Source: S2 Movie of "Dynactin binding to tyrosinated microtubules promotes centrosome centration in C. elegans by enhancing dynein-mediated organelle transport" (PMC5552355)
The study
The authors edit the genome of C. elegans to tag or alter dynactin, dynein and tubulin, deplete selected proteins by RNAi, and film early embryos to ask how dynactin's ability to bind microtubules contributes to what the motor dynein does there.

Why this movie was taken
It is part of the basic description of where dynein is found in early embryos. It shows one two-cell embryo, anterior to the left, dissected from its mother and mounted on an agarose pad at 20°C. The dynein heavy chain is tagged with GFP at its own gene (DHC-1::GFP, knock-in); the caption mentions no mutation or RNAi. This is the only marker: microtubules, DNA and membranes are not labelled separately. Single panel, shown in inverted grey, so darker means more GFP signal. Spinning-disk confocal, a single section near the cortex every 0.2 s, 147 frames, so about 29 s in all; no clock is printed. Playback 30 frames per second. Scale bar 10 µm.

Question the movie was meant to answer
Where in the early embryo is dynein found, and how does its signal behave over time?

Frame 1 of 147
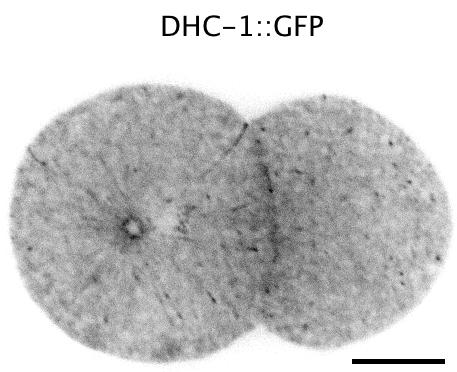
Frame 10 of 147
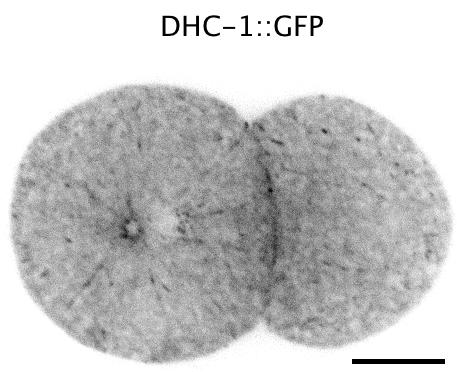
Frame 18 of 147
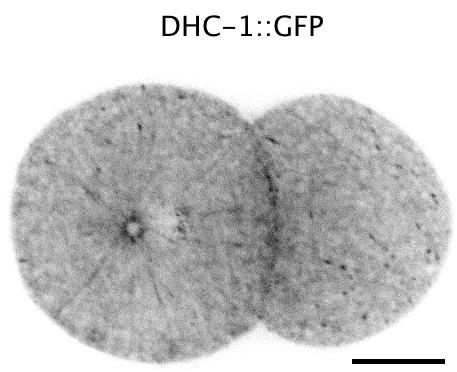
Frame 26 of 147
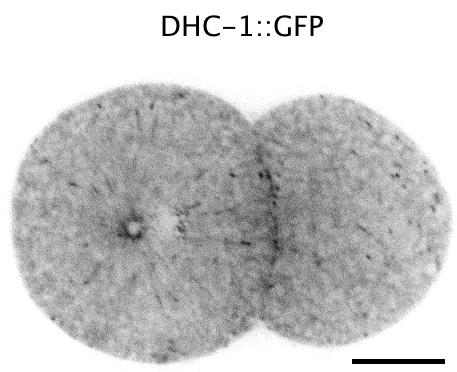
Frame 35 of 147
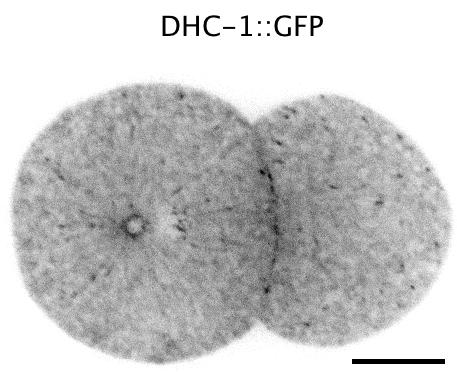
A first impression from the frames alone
Discrete rim foci lie on only one side of the probable nucleus. Several closely spaced dynein foci persist on the rim facing the contact for about the first 13 s, reduce to about one by frames 71–88, and look more like a short arc near 109–117. Dynein tethered by nuclear-envelope receptors would be expected more widely around the envelope, so the one-sided, punctate pattern is unexplained. Possibilities include clustered envelope receptors, microtubule ends meeting the nucleus, material carried by dynein, or a section grazing only one part of the envelope. One nearby element left outward by frame 81, so the population is mixed.

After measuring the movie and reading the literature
Stable dynein dots on one nuclear side
In one two-cell worm embryo, about five dynein dots stay almost still for 8 to 29 seconds on one edge of a pale, probably nuclear, zone beside a spindle pole; they outlast passing microtubule tips and are probably dynein's known nuclear-envelope or kinetochore pool, but the movie cannot say which.

The tests that would name the structure, a DNA or envelope marker, a z-stack and loss of the envelope anchor, cannot be run here. What follows rests on one cell in one movie.

Dynein in early worm embryos rides microtubule tips, coats the nuclear envelope and loads onto kinetochores. The movie was made to show the first. The first reader saw something else: a few dynein dots on one edge of a pale zone beside the AB spindle pole.

The dots are real. Four or five peaks, up to 9.7 SD, sit in a strip about 3 um long. By one criterion, at least 8 s with almost no movement, 7 of 14 rim tracks qualify (about five separate foci) against 8 of 185 elsewhere in the cell; known kinetochores in S3 give 10 of 48. Tips stay about 1.5 s at the cortex, so these are not passing tips. The dots dwindle to one around frames 85-105 and then partly return. They do not move as one body: only one of six clearly follows the centrosome. One further element leaves at roughly comet speed, so the first reader's mixed population holds.

One-sidedness is only partly testable. The sides above and below are nearly empty, with one weak late spot; the side facing the pole is hidden by its halo. The boundary is crisp mainly where the dots are. One slice cutting a steep wall there would do this, though the dots themselves inflate the measure.

The premise that envelope dynein should look even is weak. The paper's stills show beaded, uneven rims, and one mutant four-cell nucleus is beaded all round. In G45R, which strips tips but spares envelope and kinetochores, one AB rim spot survives: one embryo, one spot.

My preferred reading is envelope dynein in late prophase, about 50%, because the zone stays dynein-poor. Kinetochore dynein just after envelope breakdown is close behind, about 32%: early dots form two rough columns, and monopolar AB cells carry dynein only on pole-distal kinetochores. Against it, prometaphase spindles fill with dynein. Held microtubule ends get about 10%.

The source prints apparently this embryo in S5A with the dots unmarked. The nearest paper opened, PMC5818066, already has pole-distal dynein in AB, on chromosomes of monopolar spindles. What is left as new is small: lifetimes and a one-sided look in one normal cell. Interest is modest.

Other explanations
1) Kinetochore dynein in early prometaphase, about 32%. FOR: in frames 1-24, 9 peaks form a two-column cluster, columns about 1.0 um apart on one row, versus about 0.9 um between paired dynactin lines in S3. Not exact: nearest-neighbour spacing of S2 peaks is 0.44-0.68 um in frames 1-12 and up to 1.2 um later. Monopolar AB cells carry GFP::DHC-1 exclusively on pole-distal unattached kinetochores, which would explain one-sidedness. S5A calls the AB structure a spindle pole seen end on. S3 kinetochores are as static by the same test, 10 of 48 tracks. AGAINST: the zone stays dynein-poor, whereas prometaphase spindles fill with dynein; dynein reaches kinetochores only after NEBD.
2) Microtubule ends meeting or crossing the nucleus, about 10%. FOR: radial tracks touch the rim; one element leaves at about comet speed. AGAINST: cortical residence averages 1.50-1.67 s versus 8-29 s; no dropout of the strongest focus in 66 frames. Ends held at the nucleus are not excluded.
3) Parked vesicles or other cargo, about 6%: no marker; the 8 static spots elsewhere in AB show such objects can exist.
4) Noise, bleaching or repeated frames, under 2%. Slight focus drift may still alter focus number.

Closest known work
NEAREST OPENED: PMC5818066 (passages): GFP::DHC-1 in monopolar AB cells accumulates exclusively at pole-distal, unattached kinetochores. Same cell, same side relative to the pole; differs because the spindle there is monopolar and dynein lies on chromosomes. LEFT AS NEW: only the lifetimes and one-sided look of dots at a still dynein-poor zone in one unperturbed AB cell.
PMC5552355 (source, passages and figures): same knock-in dynein at envelope and kinetochores; no focus lifetimes or sidedness.
PMC9273622 (passages): dynein excluded before NEBD, then on spindle microtubules and later kinetochores; no one-sided rim foci in passages read.
Not opened, abstracts only: PMC6303103 (BUB-1/RZZ recruit kinetochore dynein), PMC4810093 (SUN-1/ZYG-12), PMC10337908 (dynein polarises LINC in oocytes, another tissue).

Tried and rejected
Loose tracker merged foci, replaced; the first strict version missed the y~229 focus, which a check recovers. Earlier claim that foci as a group hold station with the pole is withdrawn: correlations are mixed. Focus drift as sole cause of focus loss: pale area 416 px at frame 64, 706 at 92, foci fewest at 85-105, no simple link. Passing tips rejected for the long-lived foci. Two-column spacing retested and found only roughly kinetochore-like. Nine searches (16-18, 22, 23, 29, 30, 33, 34) found no report of one-sided envelope foci in AB; weak evidence of absence.

